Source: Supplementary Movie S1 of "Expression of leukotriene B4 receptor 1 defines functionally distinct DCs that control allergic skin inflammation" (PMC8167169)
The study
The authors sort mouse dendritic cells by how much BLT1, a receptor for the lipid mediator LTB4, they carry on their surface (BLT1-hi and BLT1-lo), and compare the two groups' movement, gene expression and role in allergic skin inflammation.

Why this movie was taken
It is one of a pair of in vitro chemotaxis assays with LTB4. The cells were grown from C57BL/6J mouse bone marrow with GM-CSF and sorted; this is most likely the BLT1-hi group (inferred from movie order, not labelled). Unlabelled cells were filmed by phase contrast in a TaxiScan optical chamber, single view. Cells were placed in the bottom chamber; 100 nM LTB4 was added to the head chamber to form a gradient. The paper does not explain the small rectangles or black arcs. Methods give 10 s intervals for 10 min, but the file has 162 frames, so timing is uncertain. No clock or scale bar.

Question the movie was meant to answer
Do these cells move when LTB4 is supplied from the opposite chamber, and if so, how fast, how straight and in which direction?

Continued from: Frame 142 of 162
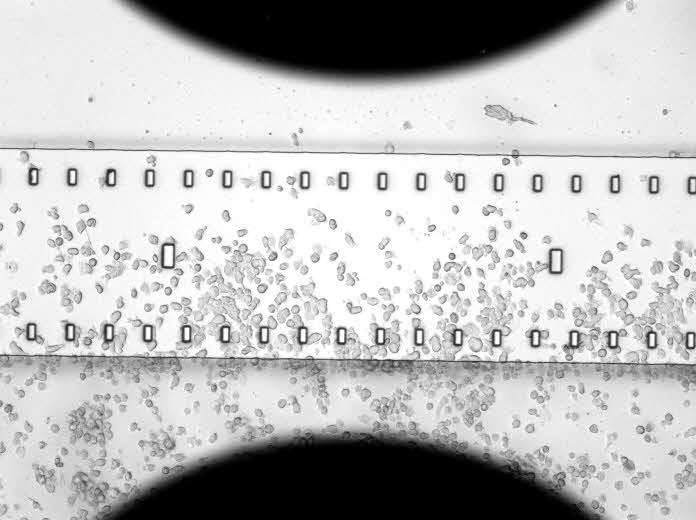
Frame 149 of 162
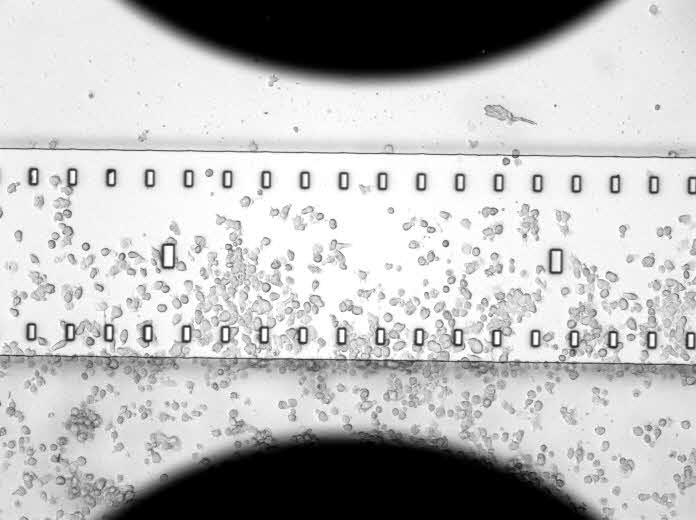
The dendritic cells send more migrants to the LTB4 side, but after crossing they follow different paths. One leaves the edge and crawls about five cell diameters into the LTB4 chamber, fast at first and then slowing. Another, already inside, travels a similar distance sideways and back toward the edge. Two or so from the far pillars reach or pass that edge. The debris is still, and the opposing headings argue against flow; weak guidance beyond the terrace, or random walking, fits better.

On the terrace, cells now advance in narrow files: one reaches the far pillars on one flank, and a column extends from the central group toward LTB4. Followers may be using contact, cleared paths or relayed LTB4, none of which is visible here.

In the loading chamber, the first clump remains compact but covers less area, through packing, stacking or loss of cells, while the deeper one loosens. Persistence is therefore not general there, so reversible adhesion with uneven local cues seems likelier than a sustained relay.

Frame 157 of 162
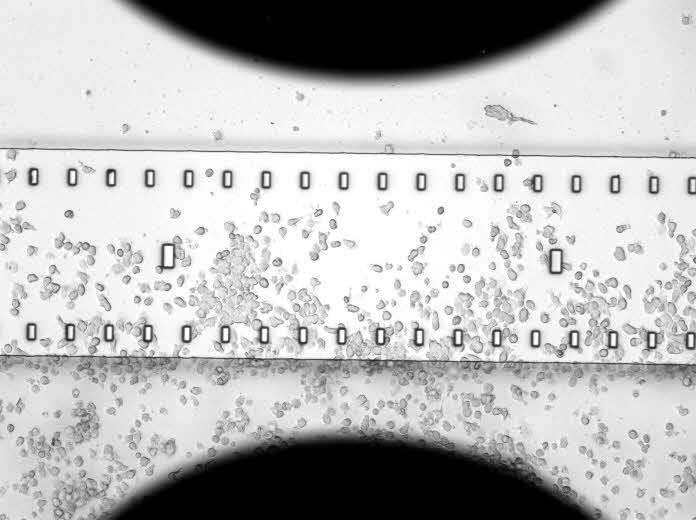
The dendritic cells keep filling the far half of the terrace, which now holds about a sixth more cells than at frame 149, and they still cross toward LTB4 one by one. One migrant from the far pillars apparently passes the edge and enters the LTB4 chamber at roughly two-thirds of a cell diameter per frame, close to the first leaders' pace. Late arrivals therefore remain capable of fast crawling. Another creeps along the edge before moving in, and one deeper cell drifts sideways and partly back. A third, which had wandered inside the chamber, crawls back over the edge onto the terrace and down between the far pillars, while the debris and two rounded cells beside its path stay fixed. Steering still looks weak beyond the terrace.

The central column thickens into a compact mass, but its tip gains almost nothing. On one flank, a dense patch breaks up, briefly strings out toward the far pillars, then scatters, and the file on the opposite flank also disperses. I gave those files too much weight: follow-the-leader guidance should last longer, so brief adhesion or chance alignment fits better. LTB4 relay could help hold the central mass, but is not visible. In the loading chamber, the first clump persists.

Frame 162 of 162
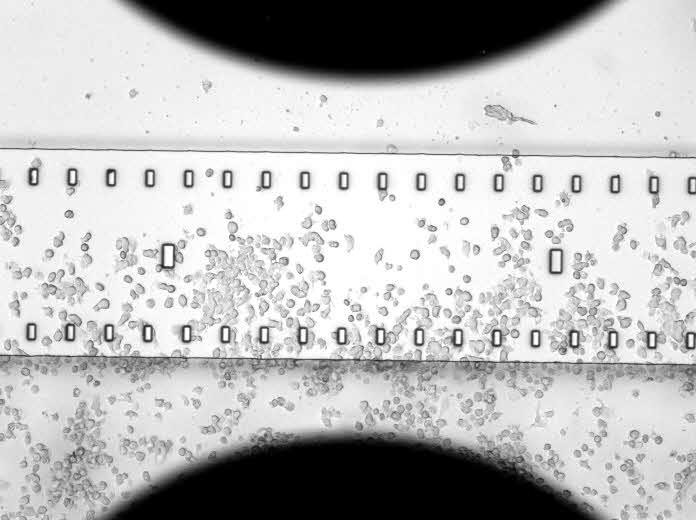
The dendritic cells end the movie still motile, but with no shared advance over these last frames. The central mass broadens sideways and opens gaps while its foremost cells gain almost nothing, so its cohesion was brief, arguing against a sustained LTB4 relay. The loading-chamber clump also stretches into a looser column joining the deeper cells; I overstated its persistence, and reversible adhesion now fits better.

In the LTB4 chamber, two cells near the edge apparently move about four diameters deeper, while the debris and a pair at the edge stay put, favouring crawling over flow. A few others reach the far pillars, but another seems to drop back from them.

Overall, the movie shows net migration toward LTB4: early leaders cross fairly straight, then a slower population wanders and regroups yet keeps filling the terrace, the far half going from about half a dozen cells at frame 30 to nearly a hundred. In the paired assay, with a similarly stocked loading chamber, that half stays nearly empty, so crowding or leakage alone is an unlikely cause. BLT1-Gi signalling probably biases these cells, but both channels are taken to have received LTB4, so chemotaxis and increased random motility remain hard to separate without a no-LTB4 control.

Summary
Dendritic cells probably sense LTB4 through BLT1, a Gi-coupled receptor. In other leukocytes, such signalling biases actin protrusion up-gradient while myosin contracts the rear; neither is visible here. At frame 1 most cells are round and wait in or beside the loading chamber. Between frames 4 and 5 some cells and debris are displaced together and the view shifts, at the same frame as in the paired assay; this probably marks LTB4 addition, which normally follows the first images (PMC5374612). By frame 30 irregular or elongated cells crawl past the first pillars, and by frames 42–56 a few leaders cross the terrace fairly straight and enter the LTB4 chamber, while debris stays put. A slower second wave fills the terrace: the half nearest LTB4 holds about 6 cells at frame 30, 28 at frame 56 and 46 by frame 82, holds steady until about frame 113, then rises again to about 70 by frame 128 and nearly 100 by frame 157. Meanwhile groups form and loosen. Few cells leave the terrace at any one time, and several that cross come back. Frame numbers are the only secure times.

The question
The movie answers partly. The cells do move, and net displacement is toward LTB4. In the paired assay (Movie S2), with a similarly stocked loading chamber, the same half-terrace holds only about 6–21 cells throughout, so crowding or leakage alone is unlikely to fill it here. Direction is clear for the population but weak for individuals: among cells followed for up to a dozen frames from mid-terrace, 30 moved more than about a cell diameter toward LTB4 and 22 away late on (frames 126–162), against 8 and 3 early (frames 31–60). Straightness is modest, with net distance about 0.4–0.6 of path length. Early leaders cover about 0.7 of a cell diameter per frame, others less. If the terrace is the standard 260 µm (PMC5374612), that is about 11 µm per frame; 10 s per frame would be over ten times the roughly 5 µm/min reported for dendritic cells (PMC6797211), so the interval is probably longer and absolute speed stays unknown. The group labels are inferred and there is no no-LTB4 or uniform-LTB4 control, so BLT1 dependence, and chemotaxis as opposed to increased random motility, are not settled.

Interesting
First, the two assays may differ more in how many cells respond than in how well they steer. The few cells that cross in the paired movie can go fast and straight. I am sure of the difference in numbers, less of the steering, since tracks there are few and dense tracks here may swap identities. Mixing differently labelled BLT1-hi, BLT1-lo and BLT1-deficient cells in one channel would test it.

Second, cells arrest or turn back near the source. One early leader stops among the far pillars by about frame 44 and stays to the end; others settle at the edge around frames 60–70. Some crossers return to the terrace, clearly between frames 119 and 128 and again at 149–157. A flat gradient, near-saturated or desensitised BLT1, or random walking would fit; a model of dendritic cell chemotaxis, in line with experiment, gives stronger responses at lower average attractant concentration (PMC6797211). Lower LTB4 doses, a tracer of similar diffusivity and a desensitisation-resistant BLT1 would help.

Third, cells gather into groups that loosen again (frames 128–162). The loading chamber of the paired assay clumps at least as much, around frames 60–90, so this does not need a large migratory response. Reversible adhesion seems likeliest; brief LTB4 relay is possible. Blocking integrins or LTB4 synthesis would separate them.

